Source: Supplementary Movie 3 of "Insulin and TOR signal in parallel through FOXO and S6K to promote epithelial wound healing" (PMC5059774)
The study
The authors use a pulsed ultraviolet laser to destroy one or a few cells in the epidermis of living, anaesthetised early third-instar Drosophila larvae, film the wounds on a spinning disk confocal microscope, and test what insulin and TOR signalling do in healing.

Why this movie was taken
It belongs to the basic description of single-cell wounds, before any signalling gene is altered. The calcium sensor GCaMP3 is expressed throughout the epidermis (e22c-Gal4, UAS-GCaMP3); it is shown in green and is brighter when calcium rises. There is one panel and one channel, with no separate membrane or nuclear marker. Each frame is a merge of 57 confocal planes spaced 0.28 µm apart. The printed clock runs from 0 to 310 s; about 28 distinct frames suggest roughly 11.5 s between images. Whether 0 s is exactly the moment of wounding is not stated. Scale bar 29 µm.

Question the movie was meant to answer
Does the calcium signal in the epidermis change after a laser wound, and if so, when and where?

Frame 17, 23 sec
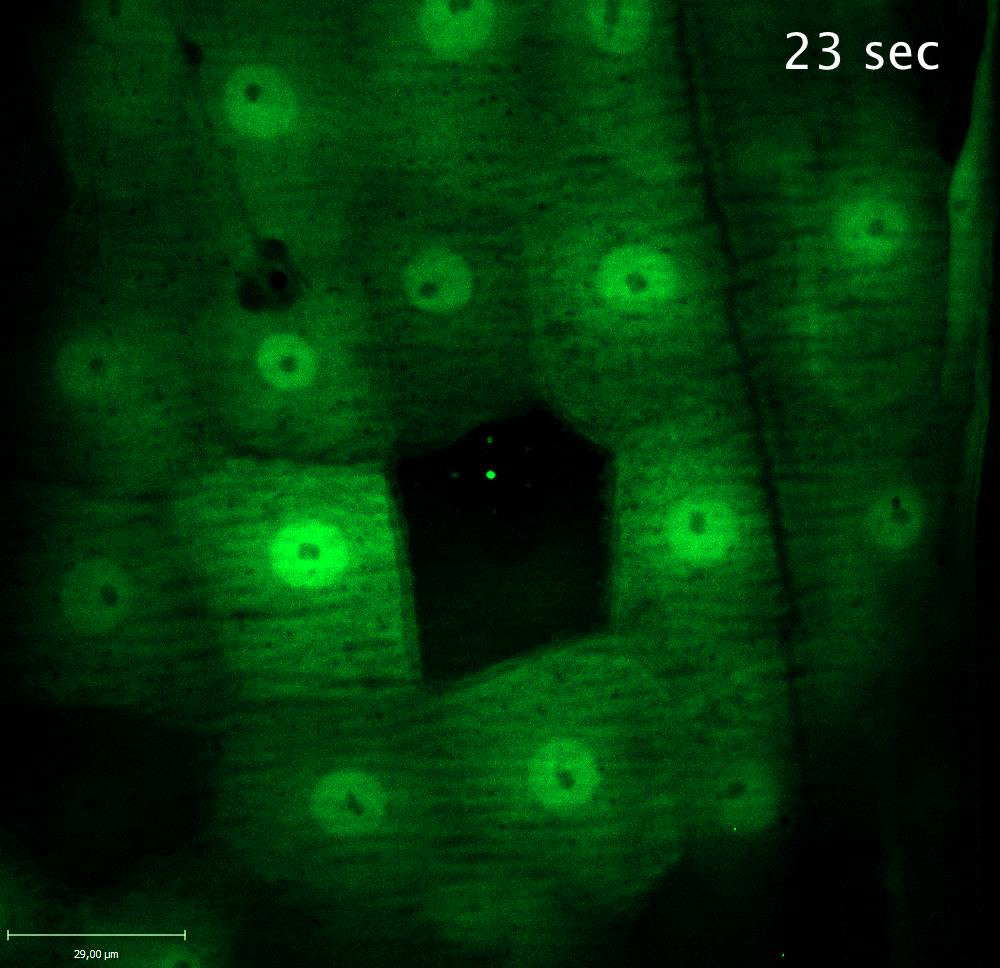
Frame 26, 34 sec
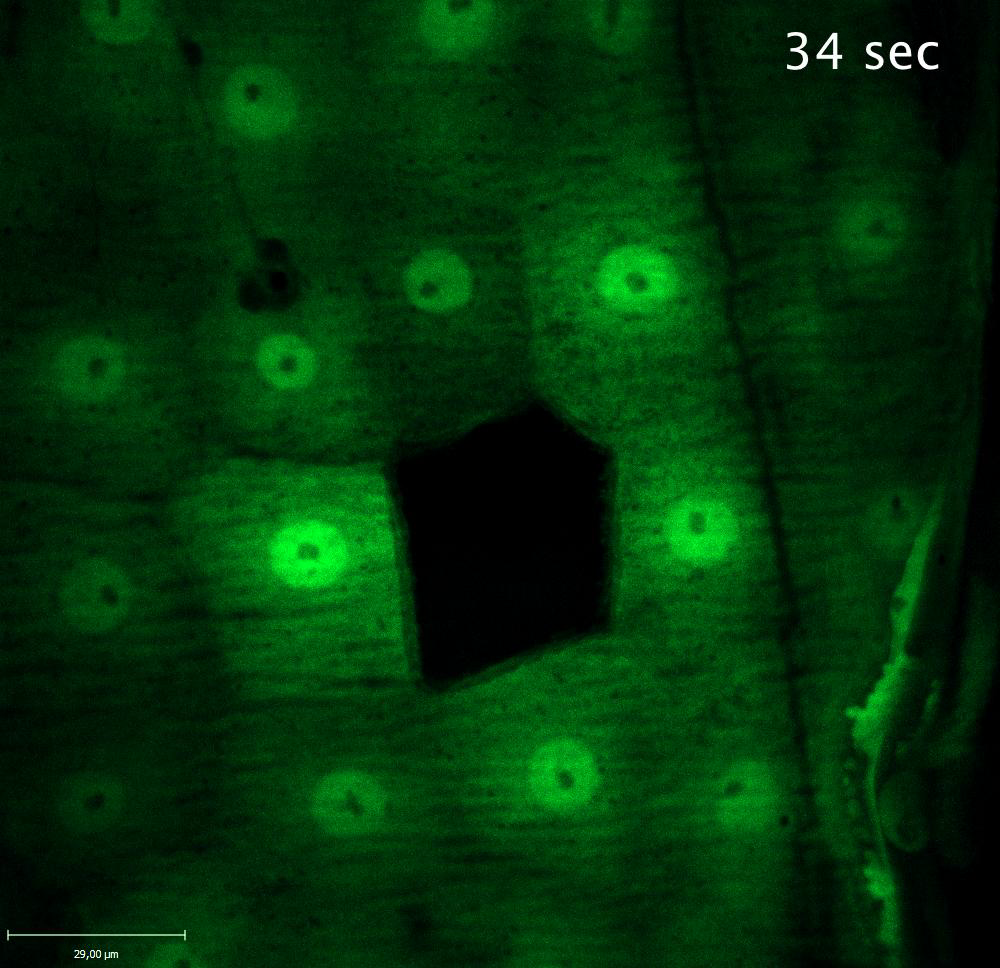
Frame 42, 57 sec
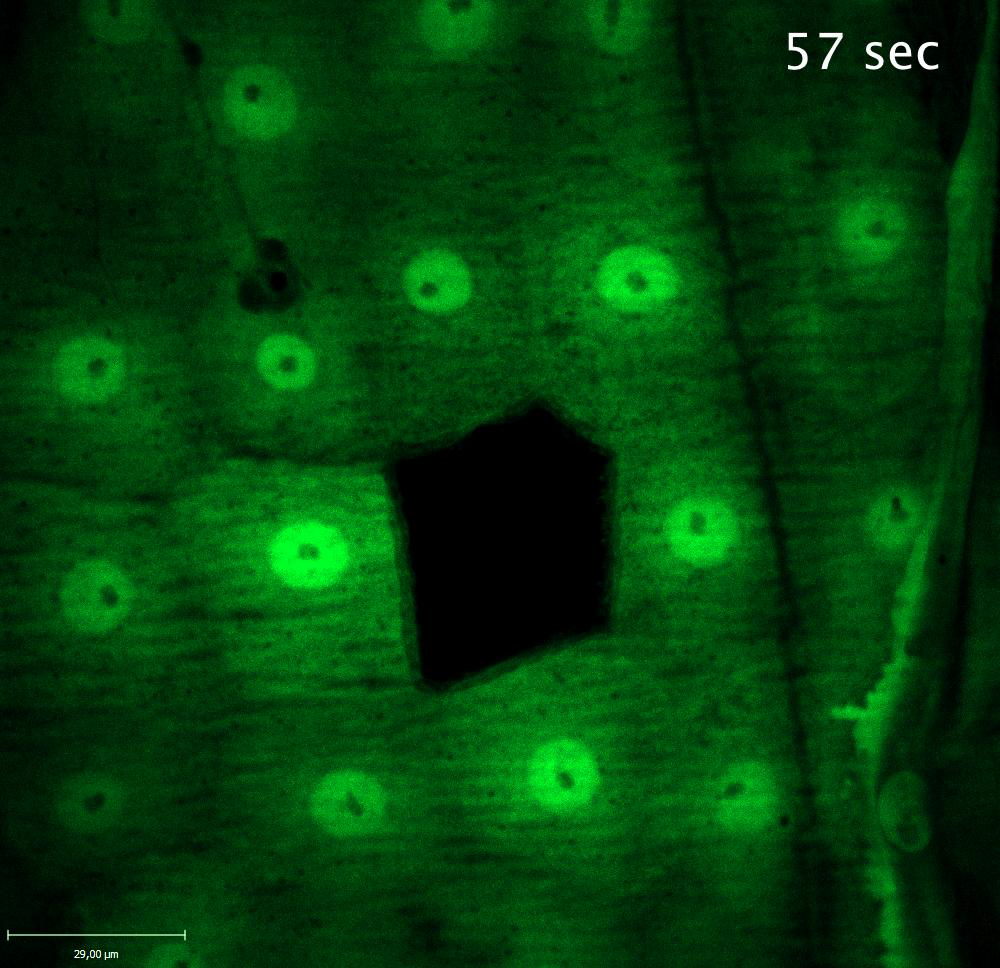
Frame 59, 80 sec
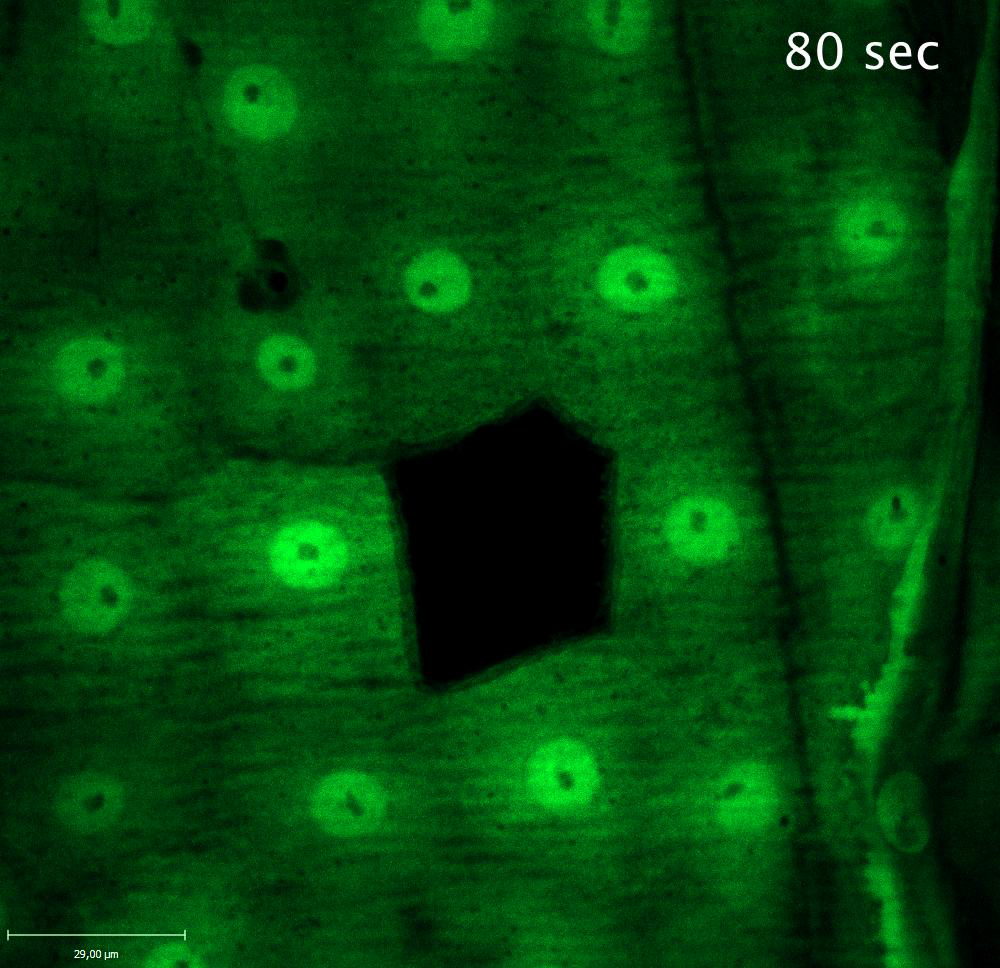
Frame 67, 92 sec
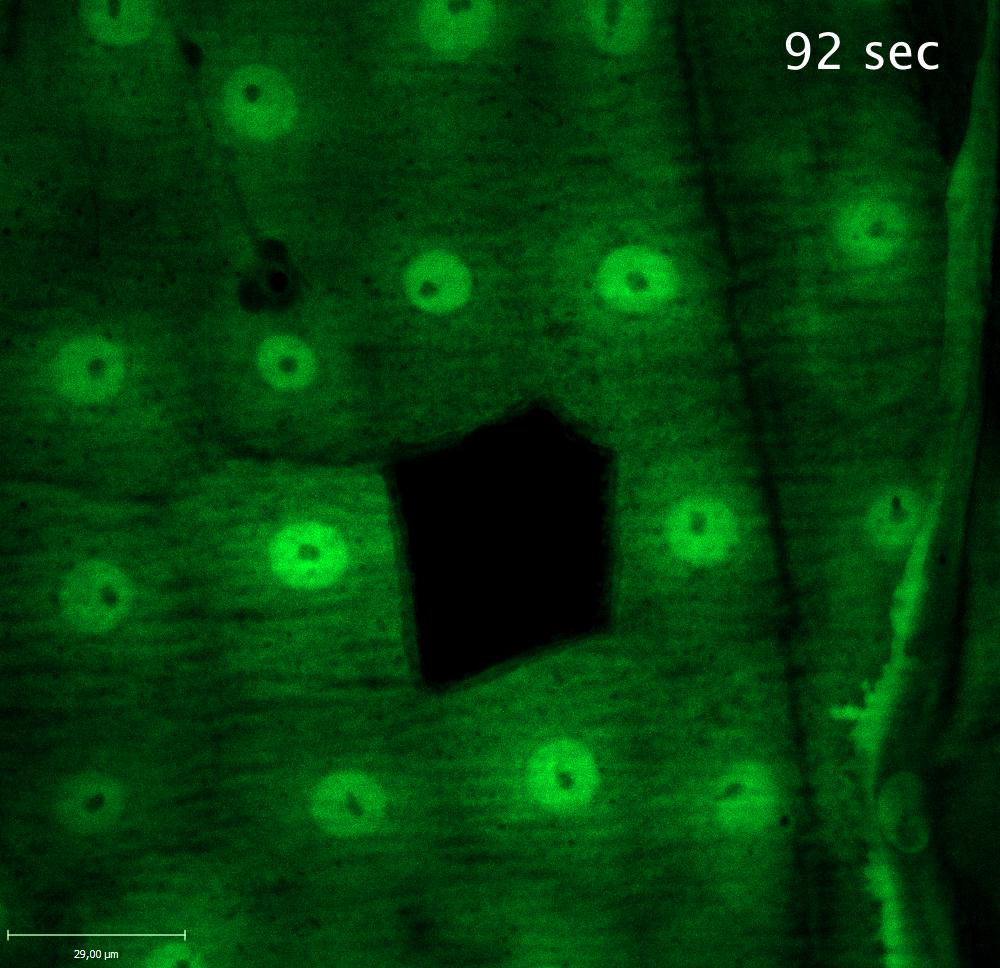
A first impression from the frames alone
Two cells on opposite sides of the wound fall almost to rest together, then recover together with a field-wide rebound. Seen: one cell had lit by 23 s, dimmed by 34 s and was nearly dark at 46 s. The other lit only weakly at 34 s and was also nearly dark at 46 s. Both were bright again by 57-69 s, when most outer cells had gained signal too. From the scale bar they lie roughly 150-160 µm apart. Inference: the first front moved about 3 µm/s, so it would need about 30 s to reach cells 100 µm away. A rebound on both sides within one or two intervals is either faster than that or nearly synchronous. Possible causes are a second, faster wave through already sensitised cells, a shared trigger such as haemolymph ligand or a body-wall contraction, or chance alignment of independent oscillators. About 11.5 s sampling cannot separate these.

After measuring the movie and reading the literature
Calcium near a wound rises, dips, rises again
In one wounded fly larva, calcium jumped in the skin cells around a destroyed cell, had fallen by 46 seconds in the six measured cells farthest from the wound, and rose again in all seventeen measured cells by 57 seconds, probably but not certainly as a second spread outward.

When one epidermal cell of this fly larva was destroyed, calcium rose in the cells around it. The first reader noticed two cells on opposite sides of the wound that dimmed at 46 s and brightened again, and suspected a very fast or synchronous signal.

First, what could not be tested: there is one wound, no other calcium movie, no calcium-insensitive marker, and an image only every 11.5 s, each merged from 57 depths.

The dimming is real. The nucleus beyond the groove reads 131, 80, 41, 132 from 23 to 57 s and the late cell 9, 45, 15, 67, with cytoplasm agreeing. The tissue does not shift, nuclei keep their inner detail, and some nearer cells brighten while these fade, so a gain change is excluded and focus loss unlikely, though structures at the right edge do change. But about a quarter of the first rise remains, one cell starts falling a frame before the other, and they are not special: all 6 cells at 79 µm or more drop below 80% of their earlier peak, and none of the 11 nearer cells does.

The rebound involves all 17 cells between 46 and 57 s. Its order is the open question. For an outward spread: 5 of 17 cells, all within 74 µm, are already rising at 34-46 s; cells peak later farther out (rho 0.79), and half-rise time follows distance (rho 0.90; profile). For near-synchrony: 10 of 17 cells pass half-rise in one interval, from 33 to 88 µm, so their order is interpolated; the clearly late cells all sit at the top edge of the image, and the two highlighted cells rise much like cells 63-68 µm away.

The best account, at 0.6, is two phases: a quick wave that fades first in the outer cells, then a longer second elevation moving outward. A near-synchronous second rise stands at 0.25. The reader's reason for excess speed fails, because the second rise had begun before 46 s near the wound and the two cells are equally far from it. The cause is untested.

The paper reports a pulse and a spreading wave; Figure 1f jumps from 34 to 310 s and so omits the dip and recovery. Pupal wounds are already described as having a first expansion and an independent later response, and embryo wounds fade from outside with some cells re-firing. What may be new is only the larval case with a visible trough, in one specimen; the primary pupal papers were not reached.

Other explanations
Field-wide near-synchronous second rise (haemolymph ligand, contraction): 0.25. For: 17 of 17 cells rise in 46-57 s, 10 of 17 cross half then, P and I both at 53.5 s. Against: 5 of 17 already rising at 34-46 s, later peaks farther out, no whole-image shift.
Independent cell oscillators: 0.08. For: embryo precedent. Against: 6 of 6 dips in the outer cells, common rebound, no further cell-specific dip to 310 s.
Movement or focus: 0.05. For: right-edge structures and strip change at 23-57 s; image depth unknown. Against: nuclei register and stay visible, neighbours change oppositely.
Display gain or bleaching for the dip: 0.02. Against: near cells rise while far cells fall. Plausible for the uniform 80-115 s fall.
Stack timing is a contributor, not a full rival: it could produce part of the apparent order but not the dip without a real fall.

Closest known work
PMC8476025 (opened), nearest: pupal notum laser wounds have a first calcium expansion within 15 s through gap junctions and 'an independent second calcium response later'; it also says cytokine/GPCR signalling follows cell lysis. Same: two phases. Differs: pupa, larger wounds; no trough and recovery of single outer cells in the passages read. Left as new: a two-phase trace in the larva after a single-cell wound, with the trough, in one specimen.
PMC3629559 (opened): embryo wave 6.9 µm/s to 39 µm; resolves distal to proximal; about 40% of cells oscillate, about 30% once. Same: outer cells fade first, some re-fire. Differs: embryo; no organised second spread in passages read.
PMC9076686 (opened): pupal single-cell ablation, 2.2 µm/s, decay from periphery to margin; no second spread.
PMC4980486 (opened): slow wing-disc waves, 0.76 µm/s, minutes.
PMC11856899 (opened): butterfly pupal wing wounds, largely synchronised oscillations at 5-7 min; far slower.
PMC9117934 (opened): notum protocol, no decisive timing.
PMC6352908 (opened): larval wound review; only a reference-list match.
PMC5640625 (abstract in search only): astrocyte proximal gap-junction and distal ATP phases.
Shannon 2017 and O'Connor 2021, recalled from memory, were not reached; their timing is unchecked.

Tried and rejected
Gain change, drift, repeated frames as causes of the dip. Non-calcium movies as negative controls: uninformative. First image as baseline: black level raised (1st percentile 12 versus 0), so the 11 s image served instead. My earlier statement that synchrony was rejected is withdrawn: 10 of 17 half-rises share one interval and the late cells are all at the top edge. Nine literature searches; three papers unavailable under the IDs tried.

